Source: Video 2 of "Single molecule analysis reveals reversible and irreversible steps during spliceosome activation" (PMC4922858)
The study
The authors use multi-wavelength single-molecule fluorescence (CoSMoS, on a TIRF microscope) to follow labelled spliceosome subcomplexes interacting with single pre-mRNA molecules fixed to a glass surface in Saccharomyces cerevisiae whole-cell extract. No cells are filmed.

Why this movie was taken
It shows the three-color experiment with extract from strain yAAH71, in which two snRNPs are labelled together. Left column: U4 (protein Prp3, SNAPf tag, Dy549). Right column: U5 (Brr2 and Snu114, DHFR tags, Cy5). Top row: 50 µM ATP, a level known from earlier bulk work to block spliceosome activation. Bottom row: 2 mM ATP, which permits splicing. White spots are fluorescent U4 or U5 subcomplexes; the pre-mRNA (RP51A, Alexa488) is not shown. Yellow circles mark fluorescent tracking beads used for drift correction. Each field is about 20 x 20 µm. Frames of 1 s were taken every 3 s; every third is shown (about 9 s apart), covering 0 to 45 min, played at 20 frames/s.

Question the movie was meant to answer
How do the number and persistence of U4 and U5 spots on the surface change over time at each ATP concentration?

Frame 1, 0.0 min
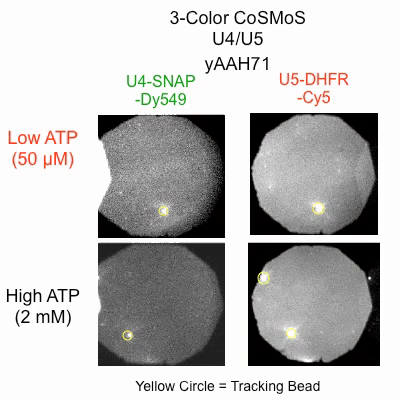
The spliceosome has barely begun to assemble on these pre-mRNAs. In yeast, U1 and U2 snRNPs first mark the 5′ splice site and branch site, then U4, U5 and U6 arrive as a preformed tri-snRNP. In that particle U4 RNA is base-paired to U6, holding it inactive. Earlier work shows that Prp28 helps transfer the 5′ splice site from U1 to U6, and Brr2, a U5 helicase, unwinds U4/U6 using ATP. U4 then leaves, while U5 normally stays through activation and catalysis.

Labelling U4 on Prp3 and U5 on Brr2 and Snu114 therefore separates two steps: joint arrival reports tri-snRNP binding, and loss of U4 with U5 retained would report activation. Low ATP should hinder the second step more than the first, so the test is how many spots of each accumulate and how long they last.

At this moment the fields hold mostly diffuse haze, probably labelled complexes diffusing through the extract, plus circled beads, which are not snRNPs. Only a few faint uncircled spots stand out, mainly U5, with few U4 candidates. They could be early tri-snRNPs, U5 bound without U4 or nonspecific sticking; a single frame, without the pre-mRNA positions, cannot say which.

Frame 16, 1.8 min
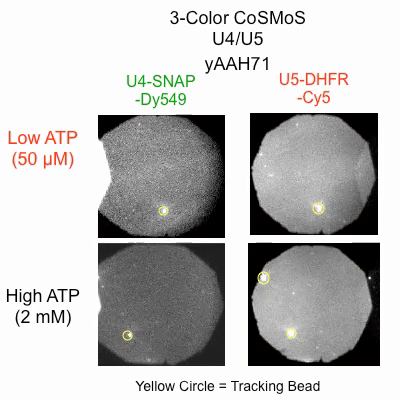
Tri-snRNP assembly is still sparse at both ATP levels, with binding turning over rather than accumulating. The opening image is held for about the first minute of the movie, so only about a minute of binding separates it from this frame. At low ATP, U5 behaves in two ways. One near the top and one near the left edge remain at about 1.8 min, while an initially prominent U5 spot fades by 1.2 min and others appear only briefly nearby. At high ATP, a new U5 spot appears left of centre between 1.5 and 1.8 min, too recently to judge its lifetime.

The short visits could be tri-snRNPs sampling pre-mRNA without being locked in, perhaps because U1/U2 complexes are not yet ready; nonspecific contacts or dye blinking could look the same. U4 candidates remain few. The one near the top at low ATP lies at the same place as the lasting U5 once the two views are aligned, so it is probably an intact tri-snRNP. No U4 loss with U5 retained is visible, so activation cannot yet be inferred or compared between ATP levels.

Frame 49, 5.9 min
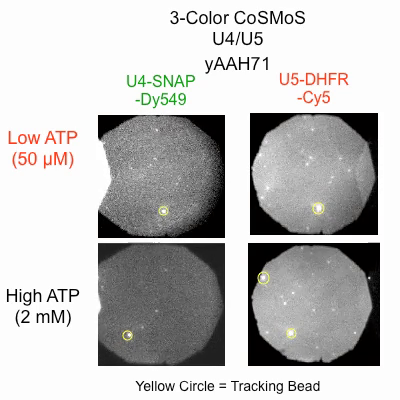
Tri-snRNPs are now accumulating at low ATP. U5 rises from a handful of spots to roughly a dozen, and five clear U4 spots lie on U5 spots: one near the top, two in the middle and two right of centre. Several of these arrived in both channels within the same few images, as expected if U4 and U5 dock as one particle. The middle pairs stay from about 3.2 min, so binding now includes more than brief sampling. A likely reason is that U1 and U2 have marked more pre-mRNAs.

At high ATP, U5 also increases, but U4 behaves differently. Near the top, U4 and U5 arrive together at about 3 min; U4 is gone within half a minute while U5 stays to the end of this interval. That is the order Brr2-driven U4 release should give, although one case could be Dy549 loss. By contrast, a U4/U5 pair that lands near the centre at about 5 min keeps both components. The U5 that appeared just before 1.8 min still shows no U4 partner, and could carry an unlabelled or already released U4.

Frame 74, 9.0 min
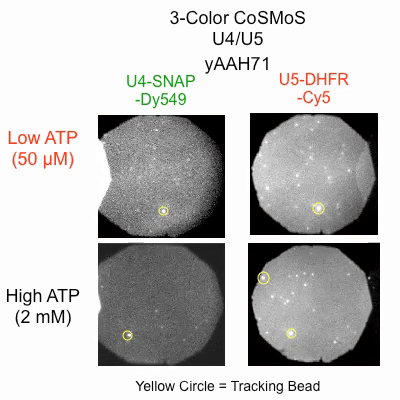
Tri-snRNPs keep accumulating at both ATP levels, but their components now part in different ways. At low ATP, U5 climbs to roughly twenty spots, with U4 on about a dozen of them. Pairs near the top and in the middle remain joined throughout, as expected if tri-snRNPs dock but Brr2 cannot complete U4/U6 unwinding. A pair right of centre disappears from both channels at about 7.3 min, so a whole tri-snRNP probably let go rather than activated.

At high ATP, U5 gains most after about 8 min, with a new group in the upper half of the field. One member of that group brings U4 with it at about 8.1 min and loses it before 9.0 min, while its U5 remains. Other pairs toward the right and lower right arrive jointly and lose U4 in well under a minute, again keeping U5. That is the order predicted for tri-snRNP arrival followed by quick U4 release, seen now at several sites. A single loss could be bleaching, but the central U4, lit the same way, has already lasted about four minutes.

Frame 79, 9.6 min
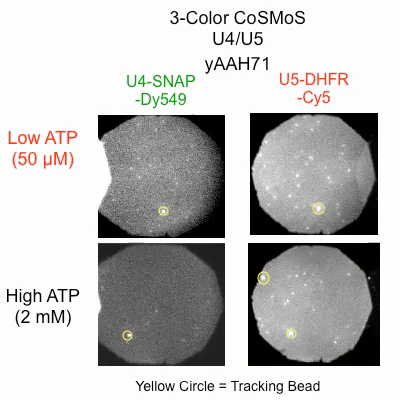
Over these 36 seconds tri-snRNP binding keeps turning over, without a large net change at either ATP level. At low ATP, a U5 spot appears in the lower half at 9.6 min, probably a fresh arrival, while most established U5 molecules stay. The central U4/U5 pair holds until about 9.5 min. U4 then drops out at 9.6 min while U5 remains, but one dim frame cannot separate U4 release from blinking or bleaching, so this does not yet weaken the idea that low ATP stalls Brr2.

At high ATP, some U5 in the recently formed upper group fades while other U5 spots appear elsewhere, suggesting that some particles leave rather than progress to catalysis, though dye loss could contribute. U4 is still sparse, but one spot near the centre persists, so rapid U4 release, if it is occurring, is not universal. No clean activation event is resolved.

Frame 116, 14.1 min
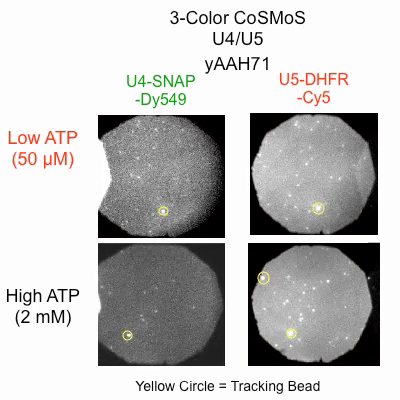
At high ATP, tri-snRNPs are now arriving more readily, and most lose U4 soon afterwards. About sixteen joint arrivals of U4 and U5 can be followed in this interval, and at a dozen or so sites U4 goes while U5 stays, against one clear loss of both. Most of these U4 visits last under a minute; toward the lower right, one U4 arrives with U5 at about 11.8 min and is gone by 12.8 min while its U5 remains. That is what Brr2 unwinding of U4/U6 should produce. At 14.1 min fresh pairs lie just above the centre and toward the right, each arriving in both channels. The long-lasting central U4 still sits on U5, so activation there is probably stalled. A neighbouring pair of U5 molecules left of centre stays from 9.6 min without visible U4, as a complex past U4 release would. Other U5 crowds in near the left edge around 12.7 min and partly clears by 13.4 min, so some binding remains brief.

At low ATP, U5 pauses at a little over twenty spots while U4 keeps rising, so about fifteen sites now carry both. A middle U4/U5 pair held since early in the movie leaves both channels at about 11.4 min, probably as an unactivated tri-snRNP.

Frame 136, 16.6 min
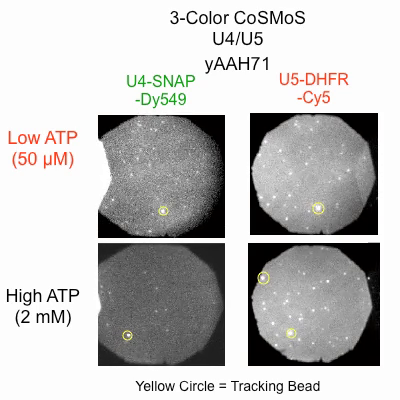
At high ATP, spliceosomes keep losing U4 while retaining U5. At about nine sites U4 goes first: one in the upper half loses a U4 held for some four minutes, while one just below the centre, one left of centre and one right of centre lose theirs within about half a minute of joint arrival. Loss of U4 alone is what Brr2 unwinding of U4/U6 should produce. Dy549 bleaching could mimic a single case, but the central U4 under the same illumination has lasted since about 5 min. Other particles take a different route. A U4/U5 pair toward the right edge and another just above the centre disappear from both channels near 15 min, suggesting that the whole tri-snRNP detached. New joint arrivals continue near the top and toward the left edge.

At low ATP, tri-snRNPs also keep exchanging. New U4 and U5 spots appear together at the lower left and right of centre, while a central pair, with U4 visible until about 15.6 min, is missing from both channels by 16.6 min. Joint loss fits docking followed by release without activation, and it is the usual outcome here.

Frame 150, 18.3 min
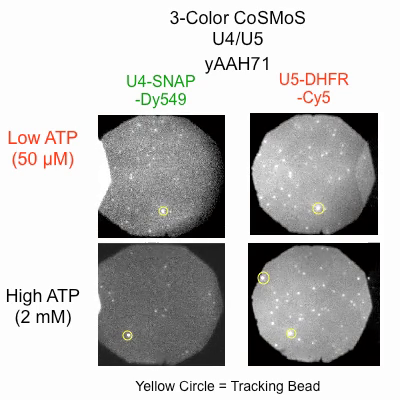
High-ATP spliceosomes are again losing U4 while keeping U5, alongside fresh tri-snRNP recruitment. One U4 just above the centre, present for about four minutes, is gone by 18.3 min, while its matching U5 stays. A U4/U5 pair nearer the top ends the same way within about half a minute. Repeated U4 loss from U5-retaining complexes strengthens the case for Brr2-driven activation. New U4/U5 pairs appear together in the upper half, just below the centre and toward both side edges, as expected for preformed tri-snRNPs. The new pair at the left edge lands beside one that has kept its U4 since about 10 min, so release is not equally fast everywhere. This steady resupply probably keeps a few U4 spots visible even though most are released soon.

At low ATP, a second U4 joins an established one left of centre by about 17.5 min, and U5 brightens there too, probably a tri-snRNP docking on a neighbouring pre-mRNA. Several U5 molecules near the top disappear, one leaving its U4 behind. That order is not activation and fits Cy5 loss best.

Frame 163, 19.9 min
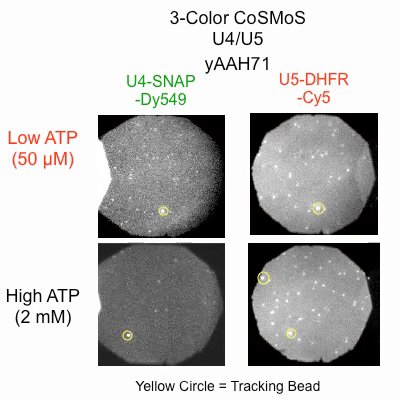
High-ATP spliceosomes now lose U4 from several U5-retaining complexes at once. The two U4 spots near the left edge are gone by 19.9 min, but their matching U5 spots remain; one U4 had been there only about half a minute, the other for nine. Two U4 spots in the upper half go by about 19.2 min, again leaving U5. The lower of the clustered U4 spots just below the centre does the same. U4 loss within a minute of arrival at most sites is what efficient Brr2 unwinding of U4/U6 should give, and the slow case shows that the timing varies between molecules. Bleaching could explain individual cases. One pair near the right edge instead leaves both channels at about 19.7 min, as a detaching tri-snRNP would. New tri-snRNPs refill the field: two U4/U5 pairs appear together in the upper half by 19.9 min. A burst of U4 near the right edge at 19.4 min mostly disappears within half a minute.

At low ATP, the U4 doublet left of centre persists with U5, consistent with stalled activation, and some lower-left U5 disappears, through release or Cy5 bleaching.

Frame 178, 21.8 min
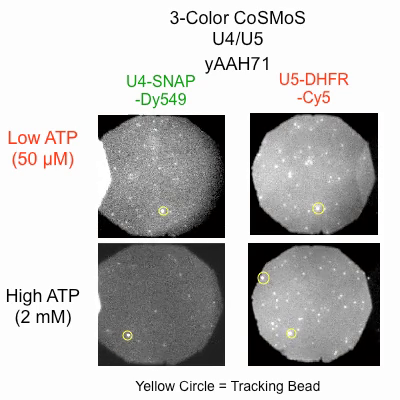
High-ATP tri-snRNPs keep turning over, and U4 loss from U5-retaining complexes remains the main outcome. Of the two U4/U5 pairs that had just appeared in the upper half, the more central loses U4 by about 20.2 min and its U5 about a minute later, so U4 left first and the rest of the complex then fell apart or lost its dye. Pairs at the left edge, in the upper right and to the lower left of centre also lose U4 within about half a minute of joint arrival, and their U5 stays. No pair is clearly lost from both channels together. Just below the centre, one of the two U4 spots goes after about five minutes, but its U5 is too weak to score as retained. The neighbouring U4 persists with U5, so activation is still not uniformly fast.

At low ATP, U5 near the centre flares around 20.2 min, dims, then clusters again by 21.8 min, suggesting repeated binding or passing labelled material. Pairs left of centre, near the centre and at the lower left, held for about five to eleven minutes, leave both channels together, as stalled tri-snRNPs letting go would. The left-of-centre U4/U5 group remains.

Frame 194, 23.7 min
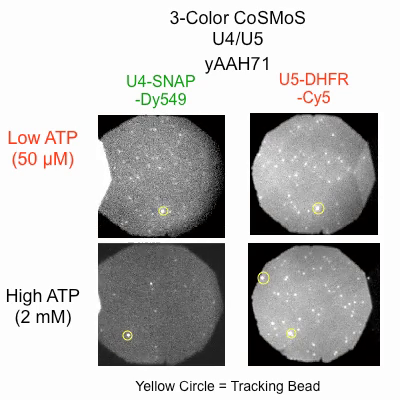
High-ATP spliceosomes hold many more U5 than U4, the imbalance expected if each U4 is held only briefly. U5 fills in toward the right edge, where several molecules now form a group, and reaches about forty spots, while about nine complexes lose U4 and keep U5. The slow central U4 still holds with U5, and near the bottom a new U4 and U5 match, as a docking tri-snRNP would. In the upper half, U4 and U5 arrive together at about 22.0 min and stay joined, another slow complex. Directly above it, a much brighter U4 appears by about 22.4 min without any U5. Its strong flicker suggests labelled material stuck to the surface rather than one tri-snRNP.

At low ATP, the central U5 cluster disperses, favouring transient binding there. Pairs right of centre and at the upper right leave both channels after seven and nine minutes. New U4/U5 pairs appear at right and lower left. Left of centre, one doublet gives way to another: a tri-snRNP docks alongside at about 23.2 min, while the older site goes dark in U4 and U5 together near 23.5 min and lights up in both again by 23.7 min. Matched loss and return favour release and redocking over blinking of either dye.

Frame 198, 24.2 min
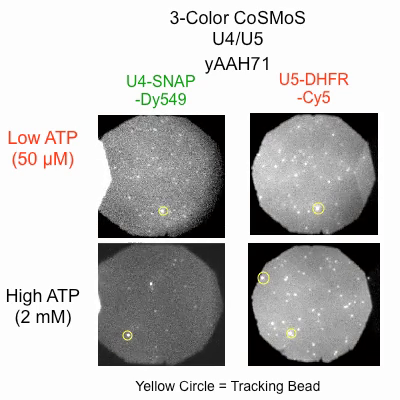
Over these 30 seconds tri-snRNPs keep exchanging, with no large net change at either ATP level. At low ATP, the left member of the U4/U5 doublet left of centre holds until about 24.1 min, then is missing from both channels at 24.2 min, while its neighbour stays. A pair right of centre, in place for less than a minute, also leaves both channels at about 24.0 min. Joint loss suggests whole tri-snRNPs falling off without unwinding U4/U6. The upper-right pair remains joined, and some lower-left U5 has faded.

At high ATP, the bright unpaired U4 in the upper half drops to about half its brightness at 24.0 min and recovers by 24.1 min. Fluctuation of stuck labelled material explains that better than release and rebinding, so brief U4 dips should not count as activation. Near the bottom, the recently docked U4 and U5 both hold. Near the top, one U4 beside clustered U5 has been there since about 20 min, and another appears at about 24 min. The central U4 persists.

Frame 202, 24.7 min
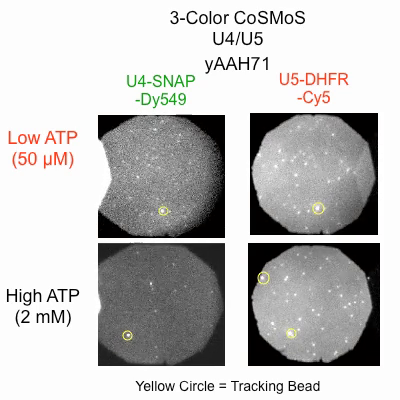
Tri-snRNP exchange continues over these 30 seconds without a clear shift in balance at either ATP level. At low ATP, the lower-left U4 dims to about half near 24.4 min and recovers by 24.7 min while its U5 stays bright. That is dye fluctuation, and it warns against scoring a single dim U4 image as activation. The left member of the former doublet stays missing from both channels, supporting whole-particle release. Its neighbour and the upper-right pair stay joined, as expected for stalled tri-snRNPs.

At high ATP, a tri-snRNP docks near the top at about 24.3 min: U4 and U5 switch on in the same image and both hold. Beside the clustered U5 near the top, the older U4 drops out by 24.5 min after more than four minutes while a faint U5 stays, which fits slow U4 release, though bleaching is possible after that long. A neighbouring U4 persists without a clear U5. The bottom pair and the central U4 persist.

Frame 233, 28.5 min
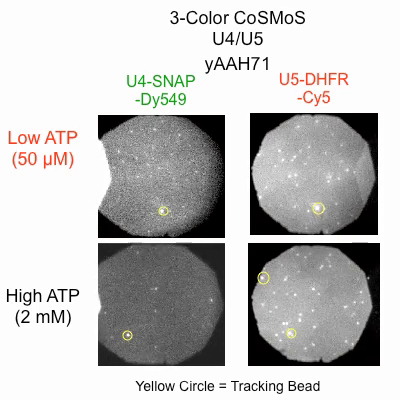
High-ATP spliceosomes keep recruiting tri-snRNPs and stripping U4 from them. About fourteen pairs arrive jointly and about as many lose U4 while keeping U5, against one clear loss of both. U5 spreads into a new lower-left group, with few U4 spots there, as expected if most U4 is held briefly. In the upper half, the bright U4 that never had a U5 partner is gone by about 27.7 min; beside its position a new U4 and U5 appear together, probably another tri-snRNP docking. A bright U4 near the right edge stays from about 26 min without a U5 match. The central U4 still sits on clear U5, a complex that has docked but not activated.

At low ATP, the left member of the doublet returns in U4 and U5 together at about 24.8 min, after about half a minute dark in both. Two dyes blinking in step is unlikely, so a new tri-snRNP probably docked on the same pre-mRNA. Its U4 then goes at about 25.5 min with U5 retained, an exception that could be bleaching or rare activation. The right member leaves both channels at about 26.3 min and both return by 28.5 min. Other pairs are lost whole after three to nine minutes.

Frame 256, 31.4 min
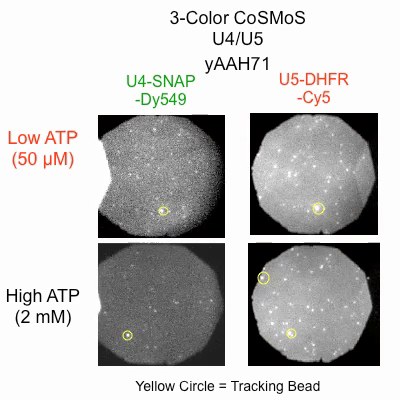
High-ATP spliceosomes are taking up new tri-snRNPs as older complexes leave. Just below the centre, the long-lived U4 gains a neighbour at about 30.3 min, and U5 spots repeat their spacing, as joint docking predicts. A further U4 to their right also has a U5 partner. The upper-half U4/U5 pair disappears from both channels at about 29.1 min, which fits whole-particle release. Elsewhere about eleven complexes, including ones right of centre and near the bottom, lose U4 and keep U5, mostly within a minute, continuing the pattern expected for activation.

At low ATP, a central U4 now has clear U5. Near the top, U5 reappears on a U4 that has stayed in place throughout, so the tri-snRNP probably never left and its U5 dye was lost and replaced; the DHFR tag holds its dye noncovalently (PMC9526040). The right-hand site left of centre loses U4 and U5 together at about 30.4 min, and both return at about 31.0 min, while a U4 also appears on the left-hand U5. Simultaneous loss and return again fit a tri-snRNP letting go and another docking. A pair right of centre held under two minutes is also lost whole, with no secure sign of activation.

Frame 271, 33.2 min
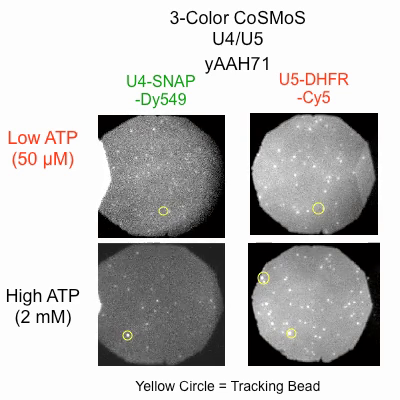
At low ATP, part of one long-followed group of tri-snRNPs breaks up while the rest stays docked. The left side of the U5 group left of centre collapses abruptly by 31.8 min, together with the U4 that had briefly joined it, as particles letting go without U4/U6 unwinding would. The right-hand member keeps both U4 and U5 at 33.2 min, so neighbouring complexes leave independently. The top U4/U5 pair also persists, so stalled docking can outlast neighbouring release. The tracking bead also vanishes in both channels by 33.2 min, but the pattern of lasting pairs still lets molecules be matched there.

At high ATP, U5 thickens into groups toward both side edges, but U4 does not rise in step, as expected if U4 is usually held briefly. U4 just right of centre disappears at about 32.5 min while its U5 stays, consistent with U4 release, and a complex beside the central U4 does the same. Near the bottom, a pair held for over nine minutes leaves both channels at about 33.1 min, so a tri-snRNP can also detach late. The right-edge U4 persists without U5. A new bright central U4 lacks a U5 partner, while another left of centre matches U5, as a docking tri-snRNP would.

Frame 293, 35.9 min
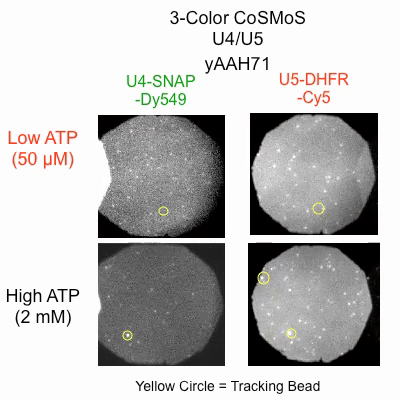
High-ATP spliceosomes lose several of their visible U4 molecules, mostly leaving U5 behind. About seven complexes, several of them toward the right and in the lower half, lose U4 within about two minutes and keep U5, and none is clearly lost whole. The bright central U4 that lacked a U5 partner is gone within about a minute, so it was probably a brief visitor and cannot be scored as activation. The right-edge U4, present since about 26 min, is gone by 35.9 min; no U5 was ever matched to it, so it too says nothing about activation. U5 thins in the left-edge group while the upper-right group holds, so complexes are also leaving or losing dye.

At low ATP, stalled tri-snRNPs let go whole. A right-hand pair held for about twelve minutes and the long-followed site left of centre lose U4 and U5 together near 34.2 min. Left of centre, U4 and U5 dock together again by about 33.8 min at one position, leave together at 35.8 min, and return together at others, as repeated docking would. The top U4/U5 pair dims in both channels but is still present.

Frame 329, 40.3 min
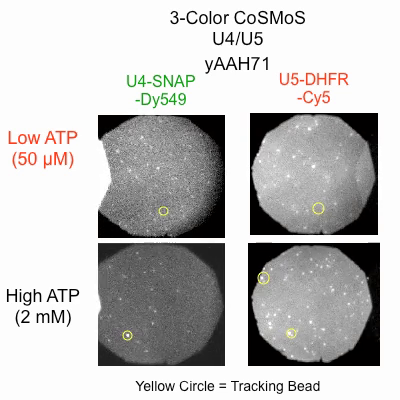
High-ATP spliceosomes build up further U5 and U4 together, yet U4 still turns over far faster. U5 thickens in the lower-left group and below the centre, and U4 reaches about twenty spots, its highest so far, as tri-snRNP arrivals come quickly. About sixteen pairs arrive jointly and about as many lose U4 while keeping U5, against two losses of both. In the U4 group that lights up right of centre around 38.9 min, most spots go within half a minute and their U5 stays, the order expected for activation. The U4 toward the right, visible at 35.9 min, goes almost at once while its U5 remains. Just below the centre, a newly bright U4 coincides with U5, as a fresh docking would. The old central U4 persists with no U5, which probably lost its dye.

At low ATP, the central U4/U5 pair brightens by about 37.4 min and stays joined through 40.3 min, supporting a docked tri-snRNP that cannot finish U4/U6 unwinding. Pairs left of centre, right of centre and near the bottom leave both channels together. Near the top, a very bright U5 still carries U4 after a short U4 gap near 38 min.

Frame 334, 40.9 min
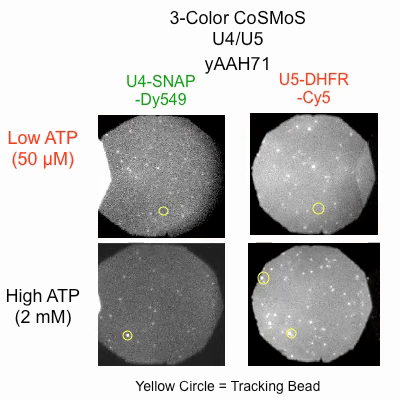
Little net change in 36 seconds: tri-snRNPs keep exchanging, and the contrast between ATP levels holds. At low ATP, U4 brightens from about 40.5 min into a small group left of centre, while U5 becomes more clustered nearby. Fresh tri-snRNP docking is likely, continuing the repeated filling of these sites. The central U4/U5 pair stays joined throughout, as expected if U4/U6 unwinding is stalled. In the upper right, a pair held for about eleven minutes loses U4 and U5 together at about 40.7 min, which fits a whole tri-snRNP letting go. U5 near the left edge fades, through detachment or Cy5 loss.

At high ATP, U5 remains abundant in the lower-left and upper-right groups, about forty spots, while U4 marks only about a quarter of them. Two complexes lose U4 and keep U5, and two others are lost whole. The U4 just below the centre persists with its U5 but dims, so it has not visibly been released. This supports brief U4 occupancy overall, with some particles leaving before activation.

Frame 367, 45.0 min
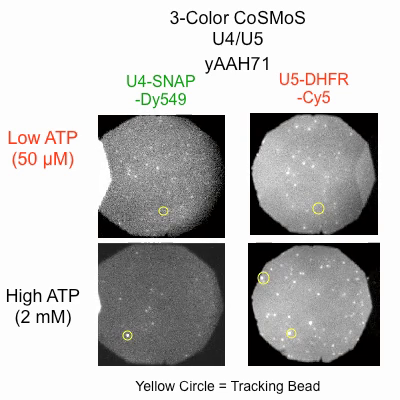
At 45 min, the two ATP levels still hold tri-snRNPs in different states. At low ATP, U4 and U5 dock together left of centre at about 41.2 min, and the U4 spots there repeat the U5 spacing at 45.0 min. The central U4/U5 pair also stays joined, as expected if Brr2 cannot finish U4/U6 unwinding. A site at the lower left loses a pair at about 40.9 min, gains another within a minute, and loses that one whole too, so one pre-mRNA probably receives successive tri-snRNPs.

At high ATP, U5 still greatly outnumbers U4, and about thirteen complexes lose U4 while keeping U5. The lower-left U5 group thins while others fill the lower right. Those losses could reflect spliceosome disassembly, abortive detachment or Cy5 bleaching; no splicing product is visible to distinguish them. The central U4 that had lasted since about 5 min finally disappears at about 44.8 min, while one just below it stays paired with U5.

Overall, U4 and U5 arrive together at both ATP levels, then part company: U4 leaves first at high ATP, and both leave together at low ATP. Dy549 can stay lit for many minutes in the same high-ATP field, so bleaching cannot account for most of the short U4 stays.

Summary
U4, U5 and U6 reach pre-mRNA as one tri-snRNP. Brr2 then unwinds U4/U6 using ATP, so U4 leaves while U5 stays for catalysis. In bulk work, yeast spliceosomes assembled at 0.05 mM ATP keep U4, while those at 2 mM have lost most of it (PMC4381053). Here almost nothing was bound at the start. U5 then rose at both ATP levels and levelled off at about 20 to 22 min. At low ATP, U4 rose with it, and about 60 to 75% of U5 sites carried U4. At high ATP, U4 rose slowly, from about five spots to fifteen or twenty, and only about a quarter of U5 sites carried it. Arrival was the same in both: of U4 spots matched to U5, 71% at low ATP and 75% at high ATP arrived with it. Departure differed. Of jointly arriving pairs whose end was seen, U4 left first in 100 of 125 at high ATP, whereas U4 and U5 left together in 48 of 64 at low ATP. So tri-snRNPs mostly shed U4 when ATP is plentiful, and mostly fall off whole when it is not. Turnover continued to 45 min.

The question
The movie answers this. At low ATP, U5 settles at about 25 to 30 spots with a similar number of U4 spots. At high ATP, U5 settles at about 35 to 40 spots in a somewhat larger usable field, with U4 at about half that or less. U4 that arrives with U5 stays a median of about 45 s at high ATP, and only a tenth stay three minutes or more; at low ATP the median is nearly three minutes and a fifth stay ten or more. After U4 loss at high ATP, U5 stays a median of about four minutes. The U4-only companion movie shows the same contrast, with median U4 stays of about one minute at high and nearly five at low ATP. U4 spots stand out from the noise at least as well at high ATP, and a few there last 20 to 40 min, so weak contrast or bleaching cannot explain most short stays. Limits remain: pre-mRNA positions are hidden, visits under about 20 s are missed, nearly half of the high-ATP U4 spots have no matched U5, and exposure may differ between the fields.

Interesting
1. U4 occupancy varies widely at high ATP. Most U4 leaves within a minute, but one near the centre stays from about 5 to 44.8 min and outlasts its U5 signal, lost at about 35 min. It could mark a stalled or damaged spliceosome, or nonspecific binding. Confidence is high for the variation, low for the cause. Dwell times on pre-mRNA and on splice-site mutants would test it.

2. At low ATP, the same sites fill and empty repeatedly. One position left of centre shows U4 and U5 appearing and disappearing together at least six times between about 7 and 34 min, and 43 of 78 joint arrivals fall at a site used more than once, against about 7 expected by chance. Two dyes switching together argues against blinking, so docking before activation is probably reversible and one pre-mRNA accepts successive tri-snRNPs. Confidence is moderate to high; sites that merely favour sticking could mimic it. Pre-mRNA colocalization and replacement with differently labelled extract would test it.

3. U5 can vanish and return where U4 never leaves. Near the top at low ATP, U4 stays bright while U5 falls to background at about 27 min and recovers by about 32 min. The DHFR tag holds its dye noncovalently (PMC9526040), so dye loss and replacement is likelier than U5 leaving and rejoining U4. Confidence is moderate. If so, U5 stays are underestimated, and loss of U5 alone should not be read as disassembly. A covalent U5 tag would test it.

